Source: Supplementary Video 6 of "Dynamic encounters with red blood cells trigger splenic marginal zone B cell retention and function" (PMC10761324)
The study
The authors use intravital two-photon microscopy, mouse genetics and cell assays to ask how marginal zone (MZ) B cells in the spleen sense blood flow, and what the adhesion receptor CD97 (gene Adgre5) does in them.

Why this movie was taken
It shows the CD97-deficient condition; a companion movie shows Adgre5+/+ cells. A Cd19-/- mouse, which lacks its own MZ B cells, was reconstituted with Adgre5-/- GFP+ B cells (green; here probably a mixture of MZ B cells and plasma cells). Transferred red blood cells are labelled with PKH26 (red; only a small fraction of all red blood cells is labelled). Transferred naive B cells are labelled with CTV (blue). The single panel is a projection of a 42-µm-thick stack in the splenic red pulp of a living mouse; the caption says a large sinus is present. The printed clock is in min:s, 0:00 to 33:05. Scale bar 50 µm. Blue arrowheads are added marks pointing to selected cells.

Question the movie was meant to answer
How do GFP+ B cells lacking CD97, and red blood cells, behave in the red pulp over about half an hour?

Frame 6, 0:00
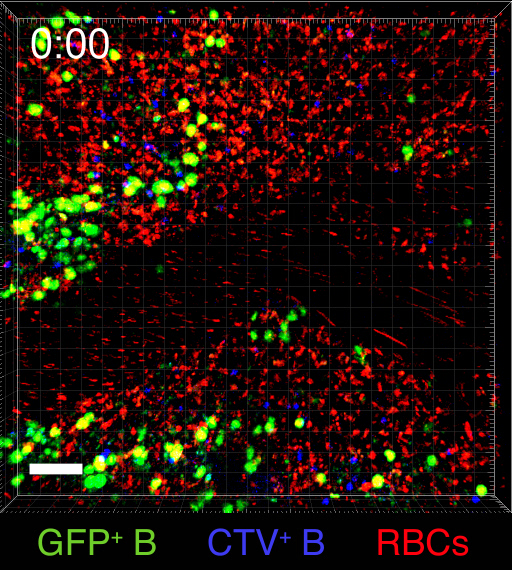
The spleen's red pulp is an open-circulation filter: blood empties into cords, a meshwork of reticular cells and macrophages, then squeezes through slits in the endothelium into venous sinuses that drain from the organ. MZ B cells normally live at the edge of the white pulp, exposed to this blood, and must resist being carried away. From other work, CD97 binds CD55, which red blood cells carry, so moving blood could pull on the receptor and signal to the B cell. This movie asks where cells without CD97 stay, move or exit.

At the start, labelled red cells already separate the two flow regimes. In the cords they are dense, compact spots, consistent with slow or held cells; in the large sinus they are sparse and drawn into parallel streaks, because they move during the scan. A single frame does not give the flow direction.

Adgre5-/- GFP+ cells are abundant in the cords, with a dense cluster bordering the sinus, a small group projecting near its opposite edge, and almost none in the lumen. The large, bright ones may be plasma cells and the smaller, dimmer ones MZ B cells, though GFP alone cannot tell; their overlap with the red-cell signal could be spectral bleed-through rather than bound red cells. Sparse CTV+ naive B cells are scattered among them.

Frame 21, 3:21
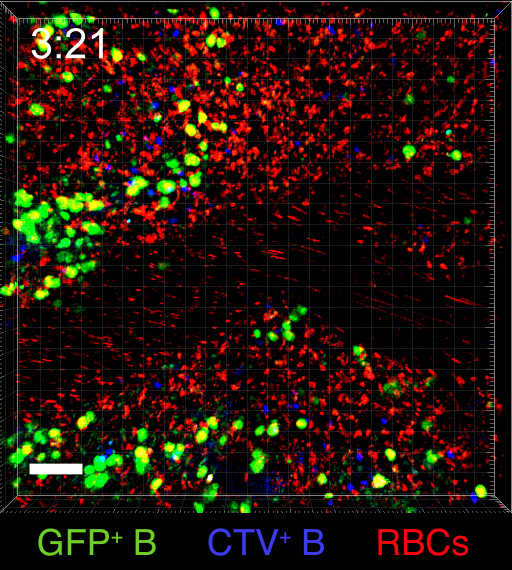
A GFP+ cell lacking CD97 probably let go into the sinus, while its neighbours held on. The arrowed cell, in the small group projecting at the sinus edge, sits in the same place at 0:00 and 0:20 and is gone by 0:40, while the rest of the group remains. In that same 0:40 scan, a similar small, elongated GFP+ cell lies about 70 µm further along this border, and by 1:00 it has gone too. If it is the same cell, it covered that distance within 20 seconds, far too fast for crawling, so blood carried it. Identity is a guess, since the path between scans was not captured.

The large, bright cells in the cords and the dense cluster bordering the sinus barely move, so adhesion or confinement there does not require CD97. Being sheltered from flow would help too. Many small GFP+ signals in the cords fade and return in place, which suits changes in depth better than migration.

Sinus red cells form new streaks in each frame, indicating continued rapid flow; cord red cells stay compact and shift only locally. One departure cannot show a CD97 effect without the control.

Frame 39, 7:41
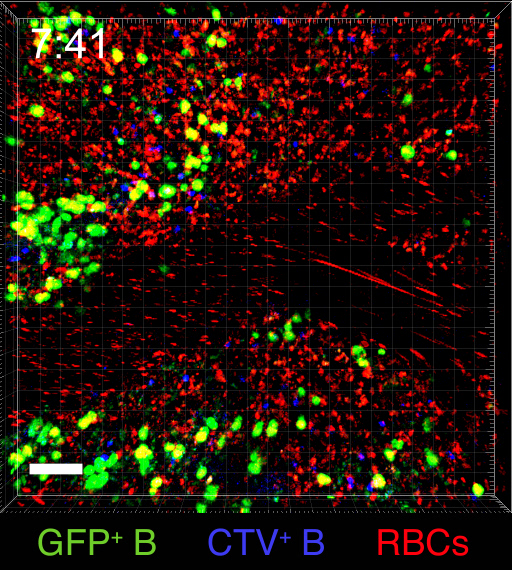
A small GFP+ cell lacking CD97 moves along the sinus boundary, exposed to the flow, and does not wash away. The arrowed cell appears at 7:21 about 30 µm from the pair at the cord edge. By 7:41 it is about 11 µm closer to the pair and rounder. That is quick for crawling, so it may be rolling or being nudged by flow while loosely attached, though active crawling is possible. It was not there at 7:01, so it either came out of the cord or was delivered by blood and caught. This is contact with the wall, not yet an exit.

Within the cords, two small GFP+ cells beside a row of large cells become distinct, the second at 4:41. Both brighten where faint GFP+ signal already lay, so they more likely rose into the imaged depth than migrated in. The large, bright cells and the dense cluster remain in place. A dim GFP+ cell overlying the sinus also stays put as red cells stream past, so it is probably attached to the wall, though the projection hides its depth.

Red-cell streaks remain parallel in the sinus and turn steeply around the cord edge at times, suggesting that the flow bends or branches there.

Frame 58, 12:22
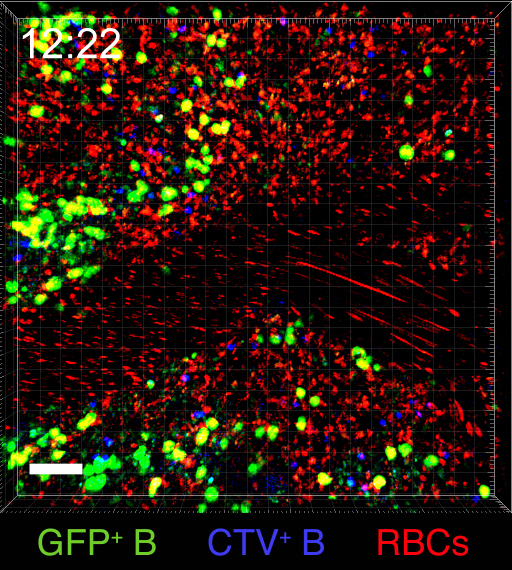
A GFP+ cell lacking CD97 appears to crawl along the sinus edge and then enter the stream. The small cell that reached the boundary at 7:41 comes up beside the anchored pair by 8:01 and rests there to 8:41. At 9:01 it is no longer on that side, and a bump appears on the pair. The bump becomes a knob, then a separate cell on the other side by 11:22, and edges further off at 11:42. The simplest reading is one cell creeping over the pair at about 8 µm per minute, a lymphocyte-like crawl.

By 12:02 that cell is gone. Two small GFP+ spots now lie just past the projecting group, roughly 90 µm further on, with a thin GFP+ streak beyond them in the lumen, along the line of the nearby red-cell streaks. All are gone by 12:22, when two small spots show in that scan at the cord border further along. Flow is probably carrying the released cell, perhaps caught at several depths as the stack was scanned, although separate cells are possible. The order of positions suggests flow from the pair past the projecting group.

A second small cell, distinct from 9:01 on the cord side of the pair, is still there at 12:22 and is not the traveller. Retention still dominates: the projecting group, the dense cluster, most large cord cells and the dim cell overlying the sinus persist.

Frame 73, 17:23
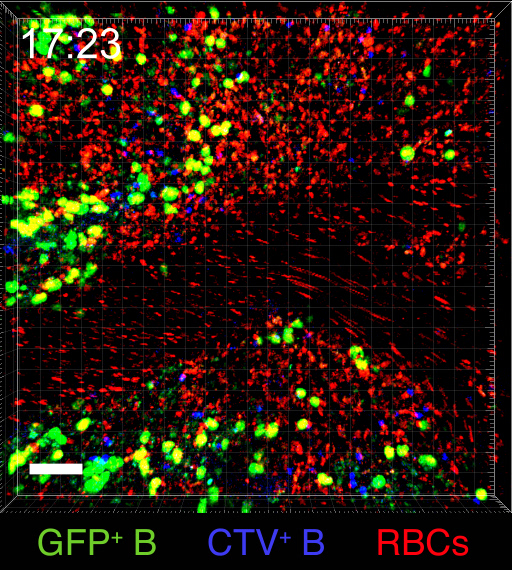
GFP+ cells lacking CD97 mostly hold their positions over these five minutes, and no new escape into the sinus is evident. The group projecting at the cord tip persists next to the fast stream, and the dim cell overlying the sinus remains in nearly the same place. Sustained attachment to the wall would explain this, although shelter at another depth remains possible. The small cell on the cord side of the anchored pair brightens and dims from scan to scan without changing place, and at 17:23 it is only faint. A resident cell at the limit of the imaged depth explains that better than departure and return. A fast exit between scans could still be missed.

Within the cords, some cells adjust their positions without leaving. The dense cluster changes shape locally, and two touching cells nearby separate slightly, consistent with slow crawling or shape change. The CTV+ naive B cells change their pattern more than the large GFP+ cells do, so they are probably more mobile. Red cells still stream rapidly through the sinus, so GFP+ cell retention does not reflect stalled flow.

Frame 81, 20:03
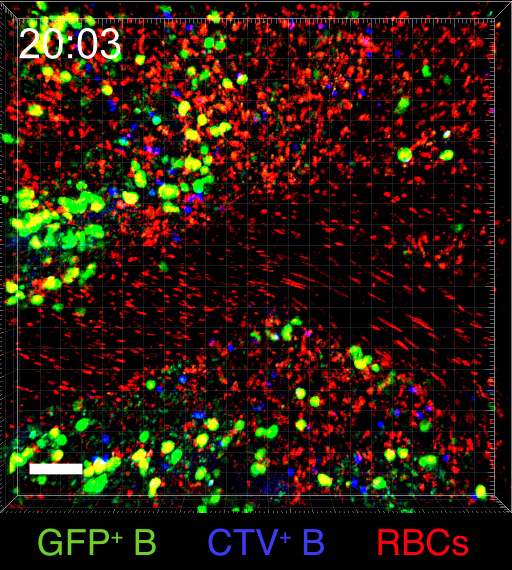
The small GFP+ cell lacking CD97 beside the anchored pair is a stable resident of the sinus edge: by 20:03 it is bright again, in the same place as before. Its flicker does not show repeated visits, and it may be attached or sheltered just inside the cord. A dimmer, diffuse GFP+ signal a little further along the boundary has come and gone at one spot since early in the movie, so it too probably lies near the limit of the imaged depth. No exit into the lumen is evident.

The projecting group and the dim cell overlying the sinus still hold while red cells stream past. Within the cords, one large GFP+ cell near the dense cluster shifts by about a cell diameter or less and then stays, consistent with slow local crawling. More cells become prominent in the sinus-facing part of the cluster within 20 seconds, too abruptly for crawling alone; a depth shift is possible.

Some stationary GFP+ cells lose and regain red-cell signal between scans, so this overlap does not reliably report bound red cells.

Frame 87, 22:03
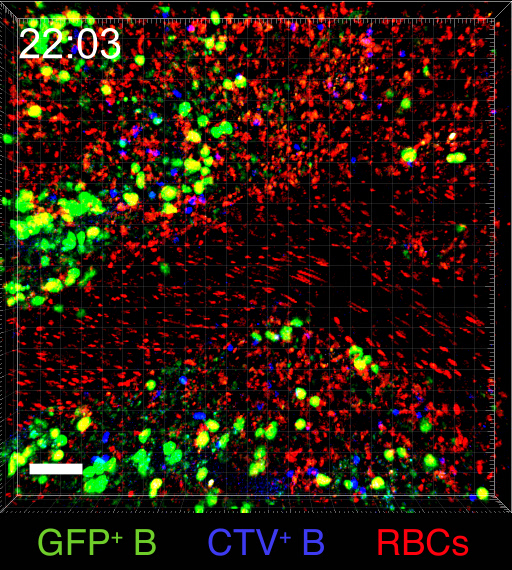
Retention again dominates: GFP+ cells lacking CD97 keep their places at the sinus edge, and no exit into the stream is evident in these two minutes. The projecting group still faces the flow, its cells now more in line along the edge, and the dim cell overlying the sinus has hardly moved while red cells keep streaking past. The small cell beside the anchored pair is bright in most scans and unmoved at 22:03, about 13 minutes after it was first distinct, so this exposed site can hold a cell for minutes without CD97. The diffuse signal further along the boundary fades after 20:43, as it has done before, so this is not evidence that a cell was swept off.

In the cord across the sinus, one large GFP+ cell elongates and shifts by less than its length, partly with its neighbours, so local tissue drift contributes.

The sinus-facing part of the dense cluster fades and brightens between scans, supporting the earlier suggestion of depth shifts rather than recruitment. A patch of red cells near the cluster thins within about a minute, consistent with local passage through the cord.

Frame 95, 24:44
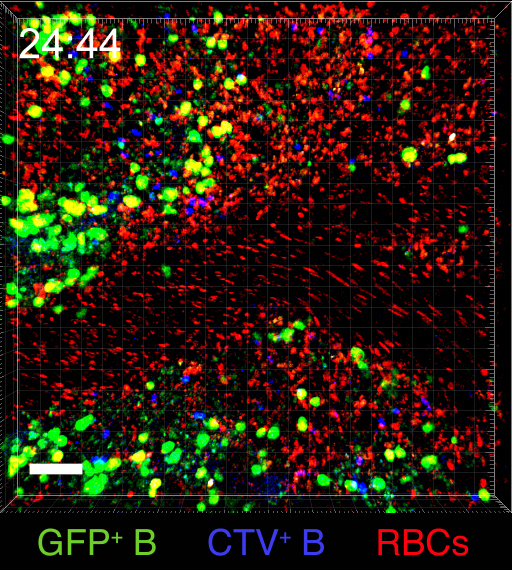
GFP+ cells lacking CD97 still mostly hold their ground, and no passage through the sinus lumen is evident in these scans. The dense cluster bordering the sinus persists, and the dim cell overlying the lumen barely moves as red cells keep streaking past. That cell now looks like a long-term wall-attached cell, although its depth remains unresolved.

Within the cords, no GFP+ cell clearly arrives or leaves. One compact cell that stands out at 23:03 was already at that spot in earlier scans, with a changing outline, so it shows persistence rather than capture. A nearby large cell changes outline and loses red-cell signal without moving, again showing that this overlap is unreliable.

The small cell beside the anchored pair is distinct for most of this interval but not at 24:44. The pair and part of the projecting group also look reduced in that scan, so a slight depth shift is more plausible than detachment.

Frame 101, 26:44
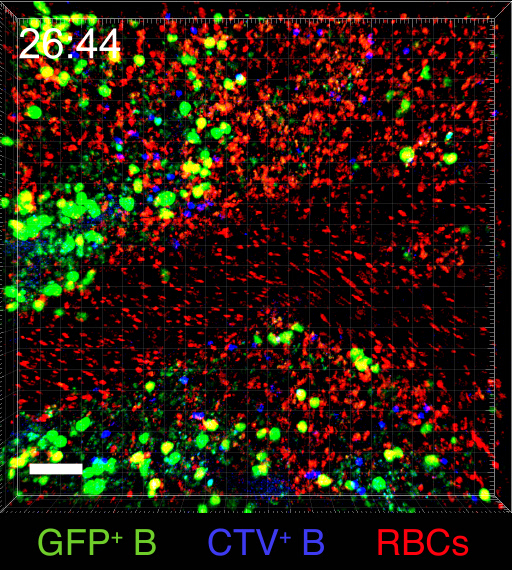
GFP+ cells lacking CD97 continue to hold at the sinus edge, and the apparent losses at 24:44 now look like depth shifts rather than detachment. The anchored pair and the small cell beside it are bright again by 25:04, dim together around 26:04 and return in place, while the projecting group fades at 25:44 and recovers. Cells that fade together and come back where they were are best explained by this edge moving slightly in and out of the imaged depth.

Sinus red cells keep forming fresh streaks past the dim cell overlying the lumen, which stays put, and no GFP+ cell is caught in the stream. Most of the streaks are now shorter than in the first 20 minutes, an early sign that the flow, or the depth being sampled, may be changing.

In the cord across the sinus, an elongated GFP+ signal becomes compact by about 26:04 with little displacement, probably a cell rounding up or one of two touching cells leaving the imaged depth. The dense cluster persists; its scan-to-scan changes show no net gain or loss.

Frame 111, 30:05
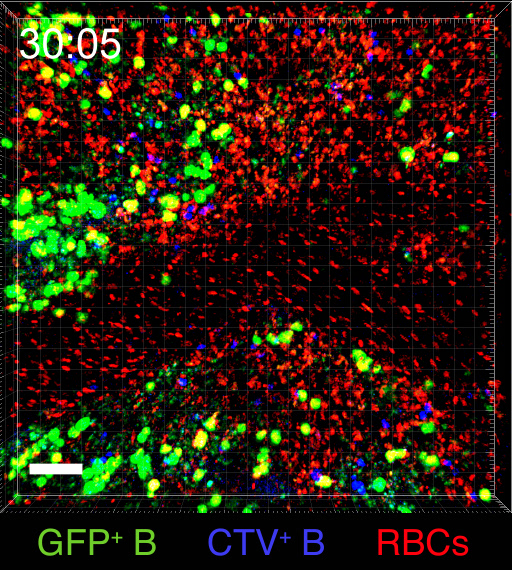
GFP+ cells lacking CD97 still hold both sinus borders, with no passage through the lumen evident in these scans. The dim cell overlying the sinus drops out at 27:44 and is back almost in place at 28:04. A cord cell near the dense cluster also vanishes and returns, and the anchored pair looks smaller at 27:44; several cells further into that cord dim one scan later. Near-simultaneous, reversible loss fits a brief depth shift of the tissue better than separate detachments and recaptures.

Red cells in the sinus change more lastingly. Their marks become sparse around 28:24 and then recover in number, but they return shorter and less elongated than before: the longer ones fall from about 17 to about 14 µm, and only a little over half are clearly drawn out. Slower flow would do this, because a cell that moves less during the scan is less smeared. The tissue shifted at the same time, so a change in the depth or part of the stream being sampled could contribute.

More cells show in the sinus-facing part of the dense cluster by 30:05, but similar scan-to-scan swings mean recruitment is not established. Several large cord cells gain red-cell signal almost without moving, again showing that overlap changes independently of migration.

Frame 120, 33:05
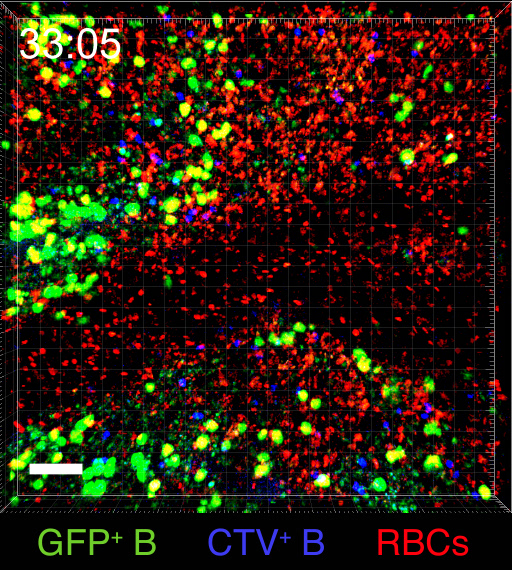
Red-cell streaks in the sinus are now mostly short, so blood flow there has probably weakened or changed direction. A few moderately long marks remain at 30:45, but most red cells are already compact, and alignment is weaker still by 33:05. This continues the shortening seen by 30:05 rather than starting a sudden new stop. Fresh patterns in each scan argue against complete stasis. Streak shape also depends on flow direction relative to the scan and on depth, and the tissue is drifting, so the slowing cannot be measured.

GFP+ cells lacking CD97 hold both borders through this change. The dim cell overlying the sinus has moved only about 10–15 µm since the start, largely together with the adjacent cord, as expected for a cell anchored to tissue rather than carried by blood. The diffuse GFP+ signal beyond the anchored pair is brighter from 31:05, but it has appeared at this site since early on, so it need not be a new arrival.

Over the half hour, most of these cells stayed put, with two probable detachments, at 0:20–0:40 and 11:42–12:02, the second accompanied by a brief passage in the stream. CD97 is therefore not required for retention here, but whether its loss alters exit needs the Adgre5+/+ comparison, with MZ B cells separated from plasma cells.

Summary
The red pulp filters blood through cords that drain into venous sinuses, so a B cell there must adhere, shelter or be carried off. Throughout, labelled red cells stayed compact in the cords, where they are slow or held, and formed fresh patterns in the large sinus each scan. Most Adgre5-/- GFP+ cells stayed in place: the dense cluster, many large cord cells and the group at the sinus edge persist from 0:00 to 33:05. A few small cells at one sinus border did not. One edge cell disappeared between 0:20 and 0:40, when a similar cell lay about 70 µm further along the border for one scan. Another reached the border at 7:21, rested beside an anchored pair, appeared to crawl across it by 11:42, and was gone at 12:02, when GFP+ spots and a streak lay further along in the sinus. Most later gains and losses reversed in place, fitting depth shifts. Sinus streaks stayed long for about 20 minutes, shortened, and were mostly compact from about 28:00, so flow probably slowed or changed direction while the GFP+ cells held; tissue drift in the same period may contribute.

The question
The movie partly answers it. Most GFP+ cells lacking CD97 remain in the red pulp for half an hour, some shift locally, and a few probably travel in sinus blood; red cells move quickly in the sinus and slowly, or not at all, in the cords. The frames at 0:00, 12:22 and 33:05 show the persistence, 0:20 to 0:40 a probable detachment, and 7:21 to 12:02 arrival, crawling and release. Retention here does not require CD97. The companion Adgre5+/+ movie, 18 minutes long, also shows mostly stationary GFP+ cells and one GFP+ streak in the sinus at 5:41, so these two fields alone do not establish a difference in exit. The stationary majority may be plasma cells, and sampling about every 20 seconds misses fast exits. The GFP+ area rises in both movies, so it is not evidence of recruitment caused by CD97 loss.

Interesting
A dim GFP+ cell overlying the sinus persists for 33 minutes and shifts only about 10–15 µm, largely with the bordering tissue, suggesting wall attachment. In other work, MZ B cells adhere to VCAM-1, which is abundant in red pulp, through the integrin VLA-4 (PMC5741619). I am moderately sure that it is anchored but unsure that it is inside the lumen. Endothelial labelling with depth views would locate it; acute integrin blockade would test its adhesion.

The cell that arrives at 7:21 seems to crawl about 8 µm per minute past the anchored pair before it is lost to the stream. Without CD97 a cell may still grip and crawl at a flow-exposed edge, with release as a separate step. I am fairly sure of the track to 11:42, less sure that the marks at 12:02 are that cell. Faster volumetric imaging of sparsely labelled MZ B cells of both genotypes would give residence times and exit rates.

Sinus streaks shorten over the last third with no evident change in GFP+ cell retention; they do not shorten in the 18-minute companion movie. Flow may vary physiologically or decline under anaesthesia or surgery, which could alter the force on B cells. I am moderately sure that flow changed. Line scans with blood-pressure recording would measure it; altering flow would test detachment.

